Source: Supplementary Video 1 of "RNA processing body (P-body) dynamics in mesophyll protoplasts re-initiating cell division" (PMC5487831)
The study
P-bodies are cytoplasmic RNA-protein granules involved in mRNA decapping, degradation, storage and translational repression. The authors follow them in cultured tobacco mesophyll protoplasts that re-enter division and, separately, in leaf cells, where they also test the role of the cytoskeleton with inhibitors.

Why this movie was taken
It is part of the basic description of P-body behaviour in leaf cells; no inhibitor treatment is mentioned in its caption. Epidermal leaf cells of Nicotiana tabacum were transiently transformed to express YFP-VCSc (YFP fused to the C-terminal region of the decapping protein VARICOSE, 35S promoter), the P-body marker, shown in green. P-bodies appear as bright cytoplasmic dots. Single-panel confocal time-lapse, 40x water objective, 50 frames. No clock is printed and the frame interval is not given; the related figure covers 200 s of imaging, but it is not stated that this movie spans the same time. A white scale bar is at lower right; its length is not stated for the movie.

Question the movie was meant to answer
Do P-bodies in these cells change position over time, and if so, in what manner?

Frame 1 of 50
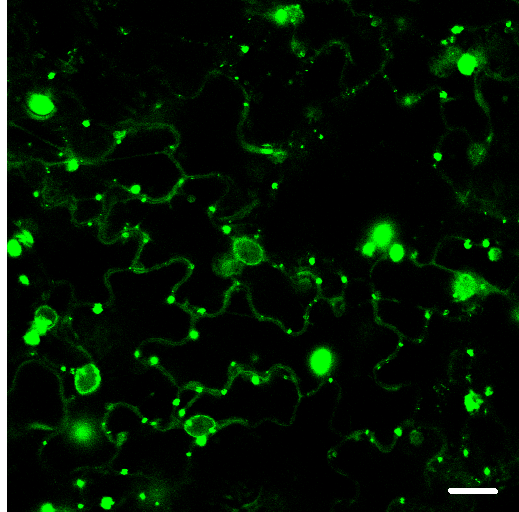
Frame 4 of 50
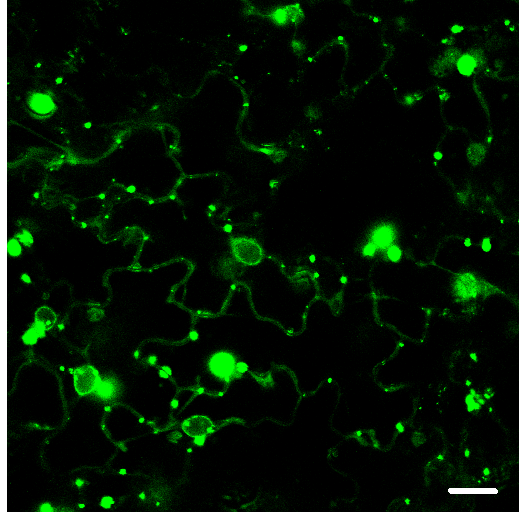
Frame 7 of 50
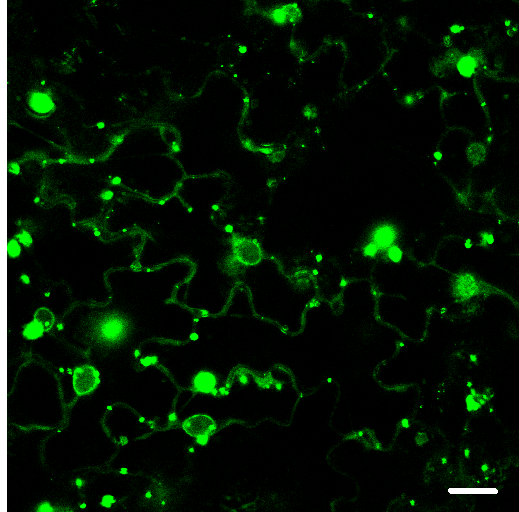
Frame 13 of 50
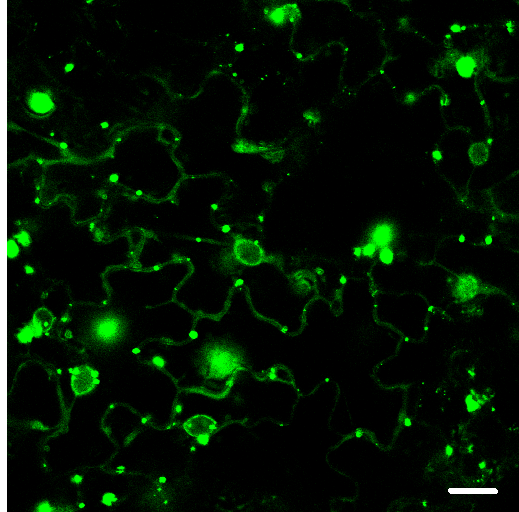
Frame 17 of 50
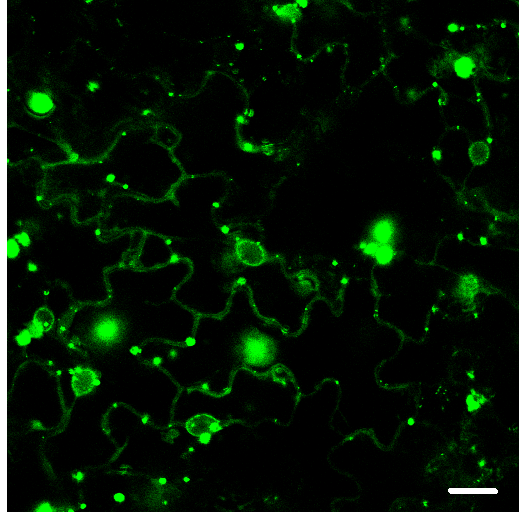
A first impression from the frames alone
The largest body overtakes a much smaller body near the same border, so speed does not fall with size. Seen: between frames 1 and 4 the largest body travels about two scale bars. A smaller bright body ahead of it shifts only slightly, is passed, and is left behind it by frame 4. Established: free diffusion slows larger particles, and a single uniform stream would carry neighbours together. Inference: the bodies either engage the transport machinery differently (more motor contacts on a large body, or a tether on the small one) or lie in different lanes or depths, the large one reaching into faster inner cytoplasm. The two may also lie on opposite sides of the wall.

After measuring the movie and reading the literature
Big marker body passes small one, probably next door
One very large fluorescent body does run past a small one in a tobacco leaf, but the small one probably lies across the cell wall, and big bodies in this movie show no general tendency to move faster than small ones.

What cannot be settled comes first: without a wall label, z-stack or clock, neither the lane of the two bodies nor their true speed can be measured, and the overtaking is one event.

The movie shows tobacco leaf epidermis carrying a YFP-VARICOSE marker. The first reader saw the largest body pass a small one and concluded that speed does not fall with size.

The run is there. The big body covers 99 px, two scale bars, in frames 1-4, with drift of at most 0.3 px. The small body followed by nearest position shifts 19 px and ends up behind. In frame 2 a second candidate matches its size better and would have it running too; the passing in frames 2-4 survives either choice.

The two are probably not sharing a road. The border is a double line, the cytoplasm of two cells with the wall between. The big body stays above it. The small body is centred on the lower line while passed, then sits 6 to 23 px below it in frames 6-9. Against this, the upper line is only 3-4 px away during the passing, so I put the two-cell reading at about 65%.

Size does not predict movement across the field: Spearman -0.005 to -0.058, with a median step near 1 px in every class. Injected motion of large bodies was detected when 20% or more were moved, so a rarer effect could be missed. Of 8 distinct large bodies, 3 ever run, in 12 of 284 steps. Yet the clear runs come from large bodies, and small runs do not exceed a shuffled control. Small bodies are also more easily lost in linking, so neither direction can be claimed. Clipping makes sizes approximate.

One large body in the actin movie runs about 2.5, 1.8 and 1 bars in successive frames, so large runners recur, once in the one movie opened.

The paper reports erratic motion with occasional fast actin-dependent runs and plots no speed against size. Fig 1 leaves similar giants unarrowed, but Fig S2 arrows a fairly large DCP2-positive body, so aggregate or P-body stays open. The nearest paper shows inert inclusions moving like organelles, with speed put down to time in flow routes. P-bodies already fall into speed classes.

Verdict: a real run and a real passing in projection. Stop-and-go motion in different places is the likeliest account; motor, streaming and tether are untested. What is left as new is small: a few giant marker bodies can run.

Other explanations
1. Larger bodies engage transport better. For: clear runs come from large bodies (4 of 7 run triplets, from 3 bodies; the 3 small triplets equal the shuffled 95th percentile), and the largest class has slightly more steps over 10 px at the 15 and 25 px limits (3.8 and 5.3% against 2.4 and 5.7% in the smallest and 0.8 and 1.9% in the next class down). Against: no positive correlation; 5 of 8 large bodies never run; small bodies are lost more often when linking (27% unlinked in the smallest class, 3-5% in the largest, at 15-25 px), which favours seeing large runs. About 12%.
2. Same cell, different depth or inner lane. For: the large body's outline blurs and sharpens. Not excluded; about 25%.
3. Tether on the small body: untestable here; compatible with any of the above.
4. Linking error in frame 1 to 2: about 40%; leaves frames 2-4 intact.
5. The large body is an overexpression aggregate rather than an ordinary P-body. For: it is 18-25 px across, nucleus about 30 px long; similar giants in Fig 1 are unarrowed. Against: Fig S2 arrows a fairly large VCS body carrying DCP2 in a protoplast. About 50%; concerns identity, not motion.
6. Drift as cause: excluded.

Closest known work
Nearest: PMC4591342 (opened). Inert µNS inclusions of 0.4-2.1 µm in N. benthamiana move at organelle-like velocities; the authors propose speed depends on time in local flow routes versus immobile cytosol. Same: cytosolic bodies move by place rather than by their own motor. Differs: smaller bodies, no overtaking.
PMC5487831 (source, opened): same movie; mixed erratic and vectorial motion, no size axis.
PMC8153422 (passages): P-bodies in Arabidopsis fall into slow, medium, fast classes; medium and fast absent in xi-k. No size comparison in what I read.
PMC4876836 (passages): induced protein bodies in N. benthamiana leaves move on actomyosin; ER-derived.
PMC13680970 (passages): organelle motion partly motor-driven, partly indirect.
Left as new: only that a few very large VCS-marked bodies (3 of 8 here, 1 in Video 2) make long runs.

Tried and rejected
Linking at three distance limits for a positive size-speed relation: none; one slightly negative. Positive control by injected steps: detected when 20% or more of large bodies were moved, so a rare effect (4% of large-body steps are runs) is below its reach. Run search: 7 triplets against shuffled mean 1.0, 95th percentile 3; finds the visible large runs, but small runs (3) equal the shuffled limit, so small runners are not established. Wall-side measurement: supports the lower cell after passing, ambiguous during it. Drift and intensity steps: none. Absolute speed: not computable. Eight literature searches found no direct size test.

